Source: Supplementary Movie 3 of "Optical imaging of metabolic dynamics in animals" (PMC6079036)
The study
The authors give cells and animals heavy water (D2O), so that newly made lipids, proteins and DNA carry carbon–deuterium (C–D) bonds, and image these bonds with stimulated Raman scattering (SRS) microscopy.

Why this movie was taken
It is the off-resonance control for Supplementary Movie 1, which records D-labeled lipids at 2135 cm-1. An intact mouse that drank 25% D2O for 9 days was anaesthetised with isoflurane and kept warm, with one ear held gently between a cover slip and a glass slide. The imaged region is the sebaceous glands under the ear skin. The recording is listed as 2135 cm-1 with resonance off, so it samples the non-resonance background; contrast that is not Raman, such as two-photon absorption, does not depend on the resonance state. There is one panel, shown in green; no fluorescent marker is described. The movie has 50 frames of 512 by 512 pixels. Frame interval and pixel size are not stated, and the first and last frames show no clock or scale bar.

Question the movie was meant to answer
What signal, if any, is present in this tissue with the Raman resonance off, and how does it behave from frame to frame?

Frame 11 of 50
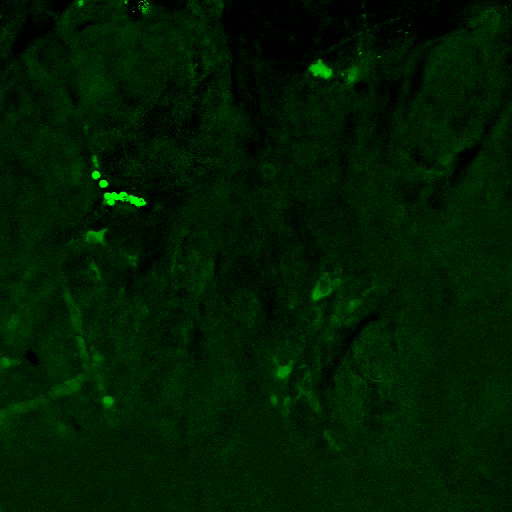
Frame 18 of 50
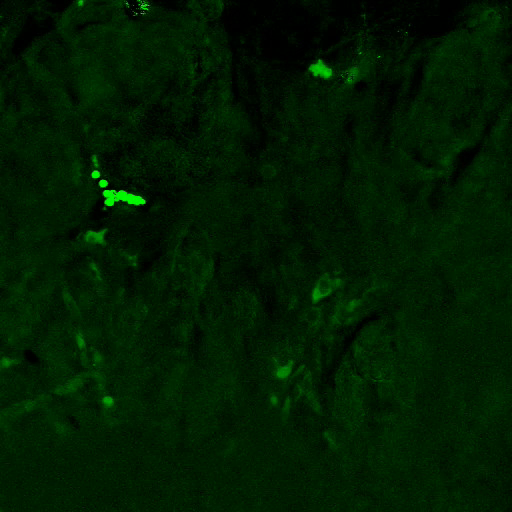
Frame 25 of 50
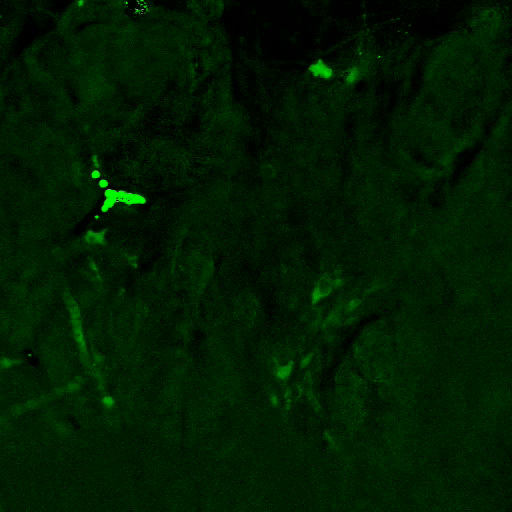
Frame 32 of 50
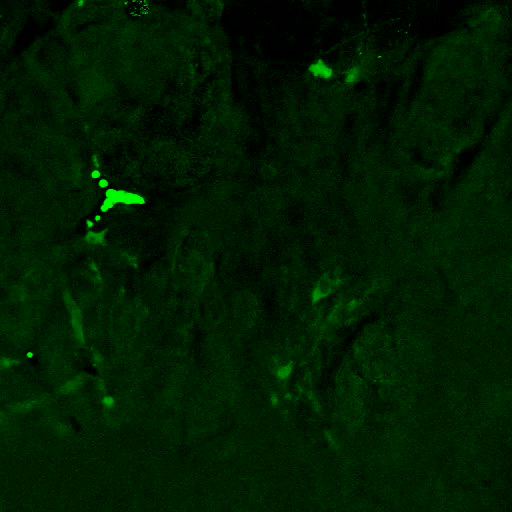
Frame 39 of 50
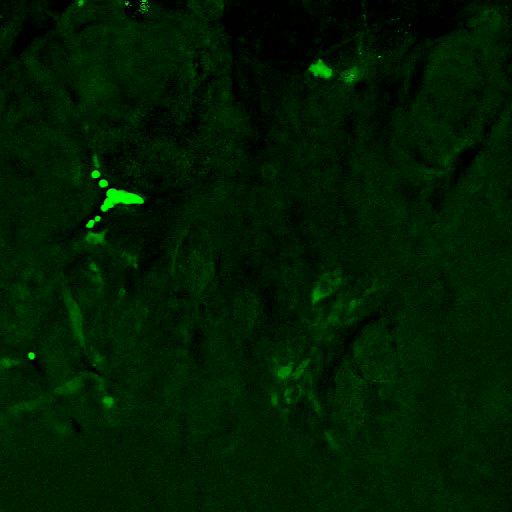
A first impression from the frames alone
Stalled places fall below tissue level before very bright bodies appear in them. Seen: the limb's course near the plug becomes darker than surrounding tissue from about frame 12-17, and bright specks then grow inside or at the edge of it. The separate oval, already dark at frame 1, gains a speck at about frame 24. Merely losing red cells took the upright capillary to about tissue level at frame 8, so the darkness may be more than absence of absorber. Established knowledge: different pump-probe processes can give opposite signs in lock-in detection. Inference: the dark phase could be an opposite-sign or thermal-lens signal from altered haem, followed by a strongly absorbing product, rather than an empty lumen. A clear plasma-filled lumen exactly in focus is the simpler alternative.

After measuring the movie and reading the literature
Blocked capillary turns darker than an empty one
In one living mouse ear imaged by laser, a capillary that lost its red cells first looked about as bright as plain tissue and then turned almost black, and very bright bodies later appeared at two of the four such black places.

The deciding tests cannot be run here: signed lock-in data, transmitted light, a plasma dye and an unscanned control. The cause and physical sign of the darkness are therefore untested.

What is seen comes from one animal and one field. Capillaries are visible because red cells absorb the two beams together. The first reader noticed that stalled places become darker than tissue before very bright bodies appear. The pixels confirm four dark sites, and bright bodies follow at two of the four, the limb and the oval. The third oval and the vessel junction never brighten.

The most informative site is the limb. Its red cells leave by about frame 8. Its mean then sits at 27-30 grey levels, as tissue does, for about four frames, and falls to 14-15 by frames 15-17 and 6-7 by frames 22-23. Bright bodies follow at frames 21-32. Two long cell-free stretches of the neighbouring upright capillary also read slightly above tissue. So loss of red cells alone probably does not explain the near-black values.

That inference has limits. Individual limb points were already at 15-25 soon after the cells left, part of the limb borders dim tissue, and short gaps in flowing vessels dip to 18-24. A perfectly focused plasma lumen keeps about 0.25.

Movie 1, recorded earlier because bodies that form in it are present when Movie 3 starts, shows the oval arising from tissue level, 36-40 falling to 18-19. Movie 2 shows none of three measured sites dark, but in a different contrast. The darkness is not steadily cumulative: the junction returns to 30, and parts of the limb and the oval partly recover.

The proposed chain from opposite-sign haem to absorbing product fares worse. Besides two dark sites without bright bodies, the plug and two Movie 1 bodies brightened with no dark phase seen. My reading, at about 0.5, is local injury during scanning at 100 plus 150 mW, leaving a plug, a scatterer or altered contents; this is inference. The display clips at zero, so a negative value can be neither shown nor excluded, and static skin elsewhere also reads near 3.

The paper's Fig. 1d, the text passages and the review file treat these movies as lipid signal plus blood flow. The nearest paper opened, PMC4208781, reports scan-driven bright damage and late bubbles. What remains new is small: one emptied limb that darkens after emptying, with three other dark sites of uncertain kind.

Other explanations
Not exclusive: 2-5 may be sub-cases of injury.
1. Clear plasma lumen exactly in focus (about 0.25). For: capillary-width dark shapes; a dark segment abuts a red-cell column; short gaps in flowing vessels already dip to 18-24, and blur or out-of-focus cells could lift true plasma values. Against: limb at 27-30 before darkening and two long gaps at or above tissue.
2. White plug: leukocyte, platelet or fibrin (about 0.2). For: stall, intermittent then persistent junction darkness, release at f50. Against: no result shows that such cells read near zero.
3. Gas bubble or scatterer reducing transmitted light (about 0.2). For: near-zero values; bubbles late in intense scanning are described. Against: oblong, slow onset over tens of frames.
4. Opposite-sign signal from altered haem, then absorbing product (about 0.15). For: floor clipping, darkening after stasis at the limb. Against: 2 of 4 dark sites never brighten, 3 bright structures lacked a dark phase, specks start at the dark edge, the oval has no visible red-cell source.
5. Lipid or refractive-index contrast (about 0.1). For: static skin at top right is also near 3. Against: oval site not lipid-bright in Movie 2.
6. Display artefact (<0.05). Against: constant tissue, small drift, dark precedes specks and is oblique to scan lines.

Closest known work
Nearest: PMC4208781 (passages opened), photodamage during repeated label-free multiphoton scanning, with flowing blood in mouse brain. Same: scan-driven bright spots, late bubbles. Differs: fluorescence readout; no dark phase in an emptied vessel in the passages read.
PMC8913696 (passages opened): in vivo transient absorption of haemoglobin with SRS. Same: strong wavenumber-independent red-cell signal. Differs: no dark phase or damage in the passages read.
PMC9841997 (passages opened): two-photon absorption, cross-phase modulation and thermal lensing as parasitic SRS signals. Same: candidate physics. Differs: no blood.
PMC4059650 (search abstract only, not opened): label-free flow in mouse ear vessels.
Left as new: one limb that empties at tissue level and then falls to near the display floor, and three other dark sites, in one field.

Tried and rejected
Drift, repeated frames, rescaling: rejected. Noise versus mean as a test of lost light: noise falls at low mean in the oval and elsewhere alike, so uninformative. Lipid map against Movie 3 darkness: median 27-31 in all lipid bins, but the 5th percentile is as low as 3 in lipid-rich bins, so a link is not excluded. Dark-area count: Movie 1 gives 0 throughout because its threshold (12) misses even the visible oval, so it is not used as a negative; Movie 3 rises from 0 to 256 px, then fluctuates at 163-301. Frame interval: not measured. Literature searches on haem sign, bubbles and damage gave no direct match; the last was refused by quota.

